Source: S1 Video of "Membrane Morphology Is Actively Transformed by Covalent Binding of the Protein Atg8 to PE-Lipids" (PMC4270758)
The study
The authors attach the yeast autophagy protein Atg8 covalently to the lipid phosphatidylethanolamine (PE) in artificial giant unilamellar vesicles, using only purified Atg7, Atg3 and ATP, and examine how Atg8-PE and membrane shape relate. No living cells are filmed.

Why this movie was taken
It is part of the tube-pulling experiments. A vesicle containing biotinylated lipid is held by a micropipette, touched with a streptavidin-coated bead (about 6 µm) held by a second pipette, and the bead is drawn back so that a thin membrane tube connects the two. The bead is on the left, the vesicle membrane on the right, and the tube runs between them. Two confocal channels are merged: Atg8 labelled with Alexa 488 (presumably green) and the membrane dye Texas Red-DHPE (presumably red; overlap yellow). The vesicle carries a high density of Atg8-PE; the exact Atg8 concentration and membrane tension are not given for this movie. Ten consecutive scans, printed clock 0 to 6.287 s, about 0.7 s apart. Scale bar 5 µm. Background and intensity were adjusted to make the tube visible.

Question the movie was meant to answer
What shape does the pulled tube have, and how does it behave over time?

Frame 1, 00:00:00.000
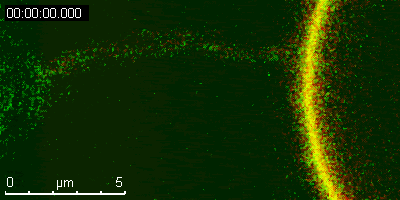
This is a minimal reconstituted system: a vesicle membrane to which Atg7 and Atg3, using ATP, have covalently attached Atg8 through PE. In yeast, the same conjugation anchors Atg8 to the growing autophagic membrane. Here Atg8 and the lipid dye coincide along the vesicle rim, as expected of a coated bilayer, though the rim is clipped at the top of the display, so its brightness cannot report coat density.

A bare bilayer resists bending, and its tension tries to draw pulled membrane back into the vesicle. From other work, a tube held between a bead and a vesicle is therefore taut, pulled by roughly 15 pN and about 80 nm wide at moderate tension (PMC10744658), too thin to resolve here. The experiment asks whether an Atg8-PE coat changes that mechanical behaviour.

The tube already departs from the taut case: over its roughly 11 µm it bows sideways by about 0.8 µm, with its signal smeared at the crest, probably because it moves during the scan. It carries both Atg8 and lipid, so the protein enters the highly curved membrane, though the contrast-adjusted signal cannot show whether it is enriched there. The bow means the tube has excess length. Atg8-PE may be stabilising the curved membrane, but low tension or flow could contribute. The bead's Atg8-channel signal, with little lipid dye, is probably adsorbed protein or bead background.

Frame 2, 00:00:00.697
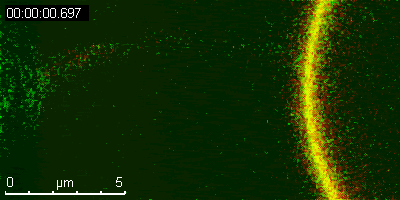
The tube seems to be moving as a flexible, slack filament, with its vesicle-side two-thirds probably swinging largely out of the thin confocal section. Over 0.7 s that stretch fades to scattered signal, while about 3 µm beside the bead stays visible along nearly the same curved path. Atg8 and the lipid dye fade together, to roughly a third or less, so the whole membrane has probably shifted in depth; loss of Atg8 alone would have left the lipid signal behind.

Thermal motion can produce such excursions when little tension pulls the tube straight, though flow or pipette drift could contribute. Thinning or a break is also possible, but a severed tube under tension would be expected to retract, and the bead-side part has not. The few remaining spots, mostly Atg8, lie along an arch bowed by roughly 0.9 µm, which also suggests the tube is still there but faint.

The vesicle rim keeps its shape, so there is no sign of large-scale membrane rearrangement. The bow's persistence in a second scan makes a one-off scanning distortion less likely, but does not show that Atg8-PE causes it.

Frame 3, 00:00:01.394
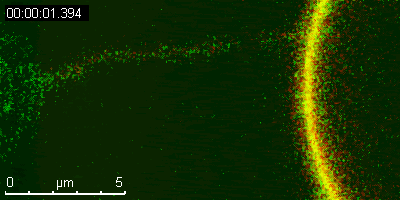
The tube is still continuous and has changed shape, so the earlier fade was most likely an excursion out of the focal section, not a break. Its faded vesicle-side part returns in both the Atg8 and lipid channels within 0.7 s, leaving only a short gap near the vesicle, where the membrane is probably still out of focus.

The single arch has relaxed into a sharper bend near the bead followed by a flatter run, with the in-plane bow roughly halved to about 0.45 µm. The tube now approaches the vesicle about 0.6 µm further along the rim than when that end was last clearly seen, in the first scan. Its base may be sliding, as a fluid bilayer would allow, or tilting in depth.

The rim and bead barely move, which makes gross pipette drift a poor explanation. Bending fluctuations of a slack tube fit better, although local flow remains possible. The smaller bow need not mean higher tension, because excess length can lie out of plane.

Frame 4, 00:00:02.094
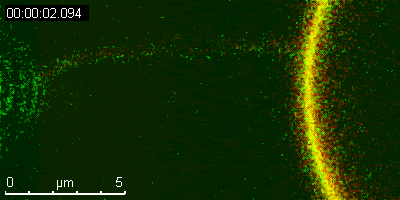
The tube keeps bending from scan to scan while signal reaches both attachments, as expected of a flexible membrane filament with slack to spare. The sharper bend near the bead has opened into a broader arch, a plateau reaching from about 2 µm off the bead to mid-tube, with a sideways bow of roughly 0.6 µm. The slack has not been taken up by the vesicle, although a single plane cannot show whether the same length has moved along the tube, swung in depth or exchanged with the vesicle.

Signal has returned in the former gap beside the vesicle, while the middle is now faint and scattered in both channels. This moving faint zone supports local excursions in depth, or movement during the scan, over a fixed break or a lasting loss of Atg8. The vesicle end has shifted back by about a third of a micrometre, which weakens the idea of steady sliding and fits back-and-forth wandering or tilt.

The rim stays put. Thermal bending remains the simplest explanation, but the contribution of Atg8-PE cannot be separated from low tension here.

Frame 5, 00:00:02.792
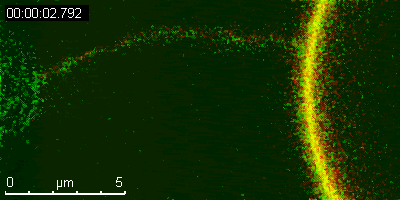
The tube has bent back into a single broad arch, so the flattening seen two scans earlier is reversible. Over 0.7 s the bow nearly doubles to about 1.1 µm, exceeding the 0.8 µm of the first scan, with its crest near mid-tube. The bead end stays put and the vesicle end shifts by only 0.2-0.3 µm along a steady rim, so the change comes mainly from the tube and not from the bead and vesicle coming closer in the plane.

The middle that was faint is now traceable in both the Atg8 and lipid channels. Length hidden in depth has probably swung back into the focal plane, although a small exchange of lipid with the vesicle could also supply it: a bow this size needs only about 0.3 µm of extra tube.

In all five scans the tube bows to the same side. An Atg8-PE-stiffened or slack tube could hold a lasting curve, and steady flow could bias it. However, the longest bend of a very slack tube should take about a second to relax (my estimate), so scans 0.7 s apart are not independent, and a few same-sided ones do not exclude thermal bending about a straight line.

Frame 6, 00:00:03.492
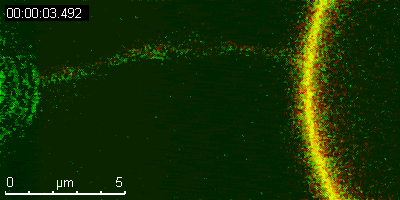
The tube has flattened while keeping its bend to the same side: the bow drops from about 1.1 to roughly 0.75 µm in 0.7 s, so the slack persists and the tube does not settle straight. Most of the tube, from about 2 µm off the bead to the vesicle, shifts sideways together by about half a micrometre, and its apparent vesicle end moves as far along the rim. With the earlier shifts, this supports a base that wanders or tilts on the fluid membrane, though so coherent a shift could also come from flow around the tube.

Atg8 and lipid signals are patchy but still run the whole length. They spread sideways in places, most around mid-tube, probably because the tube moved during the scan or lies partly out of focus; real widening cannot be excluded.

The vesicle rim is steady, but the bead is changing: its Atg8-channel signal, level for the first three scans, has since doubled and sharpened into rings. The bead is therefore probably drifting in depth, carrying the tube's attachment with it, so I would not attribute all the motion to thermal bending. A sixth same-sided bow, so soon after the fifth, does not by itself separate a lasting curve from slow fluctuation.

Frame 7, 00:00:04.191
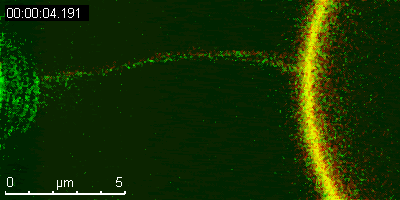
The tube is still being displaced the same way as in the last scan: its middle and its vesicle end move on by a further 0.3 µm or so, while the bead attachment shifts little. The base has now slid or tilted roughly 0.8-0.9 µm along the rim in 1.4 s without turning back, so this stretch of motion is a slow drift and not a scan-to-scan jitter. A long-wavelength bending fluctuation of a slack tube could do this, and so could a gentle flow pushing tube and base together. Near the rim the signal is diffuse, so the base position is approximate.

The bow holds at about 0.7 µm, but its crest has moved about 1 µm toward the vesicle. The 3 µm beside the bead now run close to the end-to-end line before turning up into the arch, giving a slight inflection without crossing to the other side. A steady push on a uniform slack tube would tend to make a symmetrical arch, so this lopsided shape favours redistribution of the bend along the tube, although a constrained angle at the bead could also produce it.

Atg8 and lipid now trace a narrower line over most of the tube, making the previous sideways spread more likely motion or defocus than lasting widening. The bow keeps its side for a seventh scan, still without isolating Atg8-PE as the cause.

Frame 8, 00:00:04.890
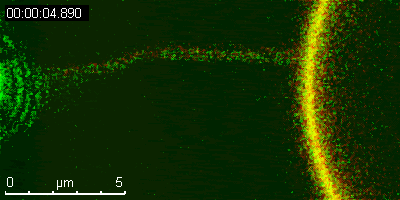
The tube keeps its slack but redistributes the bend, as its vesicle end turns back after two shifts the other way. The base returns by 0.2-0.4 µm and the arch's descending limb opens into a nearly flat run, while the limb rising from the bead steepens and the stretch between them barely moves. This return is consistent with an attachment that wanders or tilts on a fluid bilayer. Measured from the new end-to-end line, the bow drops to about 0.6 µm and its crest lies 1-2 µm closer to the bead, so part of the apparent flattening comes from the base and not from membrane being pulled in.

The nearly straight stretch beside the bead persists for a second scan, which makes a constrained angle at the bead attachment more plausible. However, the bead's Atg8-channel signal keeps climbing, to nearly three times its starting level, so the bead is probably still drifting in depth.

Atg8 and lipid spread wider again and together grow brighter, most clearly in the middle of the tube, where both rise by well over half. Defocus alone would dim the tube, so more of it has probably entered the focal section while moving during the scan. A wider tube would also be brighter, because fluorescence scales with tube diameter (PMC10744658), so real widening is not excluded. The vesicle rim remains steady.

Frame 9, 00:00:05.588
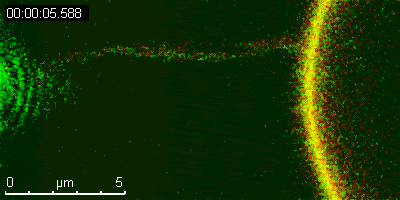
The tube now takes a clear S shape. A crest stands 0.4-0.7 µm to the usual side, some 3 µm from the bead, while the vesicle-side stretch sags to the end-to-end line, at most about 0.1 µm beyond it, before rising to the rim. The bead-side stretch has swung by 0.5-0.6 µm and the vesicle end by 0.4-0.6 µm, while mid-tube hardly moved. Such higher-order bending fits a slack tube, because tension would suppress these undulations.

A single-sided curve fixed in the tube, or a uniform push from flow, would not readily make a crest and a trough together, so both explanations weaken; the crossing itself is too small to rest much on. The stretch beside the bead, nearly straight for two scans, now leaves steeply, so a rigidly fixed angle there is less likely, although the bead's continuing change leaves room for its movement in depth.

The base has moved the same way twice, 0.6-0.9 µm in total, undoing its earlier drift along a steady rim, which is consistent with sliding or tilting. Atg8 and lipid still trace the whole tube, so the coated membrane remains connected.

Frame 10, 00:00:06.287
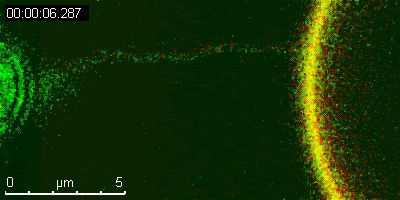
The tube now carries a main crest about 3 µm from the bead and a weak second one beyond mid-tube, so its bends have been redistributed again. In 0.7 s the vesicle-side stretch, which had sagged to the end-to-end line, rises by 0.2-0.3 µm, leaving a dip some 2 µm closer to the bead that is less than 0.1 µm deep. The trough was therefore transient. Little tension would let bends this short persist or travel along the tube.

Atg8 and lipid fade together, to about half or less, over the middle and vesicle-side thirds but not on the rim, so that part has probably left the focal section. The bead-side stretch drops by 0.25-0.45 µm. The bead's Atg8-channel signal has now risen about 3.6-fold, its rings changing and a haze without lipid extending onto the tube side. The steady rim makes a change of the whole focus unlikely, so the bead itself is probably moving in depth and may drive some of the tube's motion.

Across 6.3 s the Atg8-PE-bearing tube never visibly detaches and never becomes straight. Membrane that favours curvature because of Atg8-PE could stabilise such a slack tube, but testing that needs an Atg8-free tube at known tension.

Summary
Atg7 and Atg3, using ATP, attached Atg8 to PE, coating a vesicle from which a bead drew a membrane tube. Tension normally pulls such tubes straight, because extra length is drawn back into the vesicle. Here the tube kept excess length throughout. It bowed by about 0.8 µm at 0 s, and its vesicle-side two-thirds faded at 0.7 s and mostly returned by 1.4 s, probably an excursion in depth. The bow shrank to about 0.45 µm at 1.4 s, regrew to 1.1 µm at 2.8 s and flattened to about 0.75 µm at 3.5 s. The bend then shifted along the tube: a lopsided arch at 4.2 s, an S at 5.6 s and a main crest with a weak second one at 6.3 s. Its base appeared to wander along the steady rim, one way by 0.8-0.9 µm from 2.8 to 4.2 s and largely back by 5.6 s. The tube never visibly detached, straightened or retracted. Thermal bending of a slack tube explains this best, with the Atg8-PE coat possibly stabilising it. Flow may contribute, and so may the bead, whose signal climbed steadily from 2.1 s to 3.6 times its start while the rim stayed constant, probably because the bead drifted in depth.

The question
The tube is a thin, flexible filament that is curved and changes shape within 0.7 s. The movie answers this clearly for overall shape and motion: the arches at 0 and 2.8 s, the flattened run at 1.4 s and the S at 5.6 s show it best. It answers only partly for fine shape, because the tube's true radius is unresolved, its apparent width and brightness vary with motion and focus, and fading hides parts of it. It does not show why the tube is slack: holding force and tension are not given, and no Atg8-free tube is shown. A role for Atg8-PE remains an inference.

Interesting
First, the slack implies very little pull. A bare tube under moderate tension was held by about 15 pN (PMC10744658); treating this 10.5 µm tube as a taut string, such a force would allow thermal bows of only about 30 nm. Bows near 0.8 µm would need roughly 0.02 pN, if they are thermal. Atg8-PE may give the membrane a preferred curvature, so that a tube needs little force; Atg8-PE is reported to insert two phenylalanines shallowly and perturb the membrane (PMC12005411). I am moderately confident of low axial force, less so of its cause. Measure force with an optical trap across Atg8 densities and tensions, then remove Atg8 with Atg4.

Second, bends a few micrometres long do not show that the coat is soft or stiff. I-BAR-coated tubes were no stiffer than bare tubes of the same diameter (PMC4956757), and tubules of the endoplasmic reticulum, about 44 nm in radius, have a persistence length near 3 µm (PMC5705721). My guess is that Atg8-PE likewise adds no rigid scaffold, with low confidence, since flow and bead drift can mimic bends. Faster volumetric imaging of Atg8 tubes and bare tubes of equal diameter would test it.

Third, the base seems to shift by up to about 1 µm along a rim that stays still. I-BAR tubes slide freely on a vesicle at low protein density but stop at high density (PMC4956757), so sliding here would suggest that the Atg8-PE coat remains fluid. Tilting out of focus is equally possible, so my confidence is low. Photobleaching Atg8 and lipid separately, with three-dimensional tracking of the base, would distinguish these.

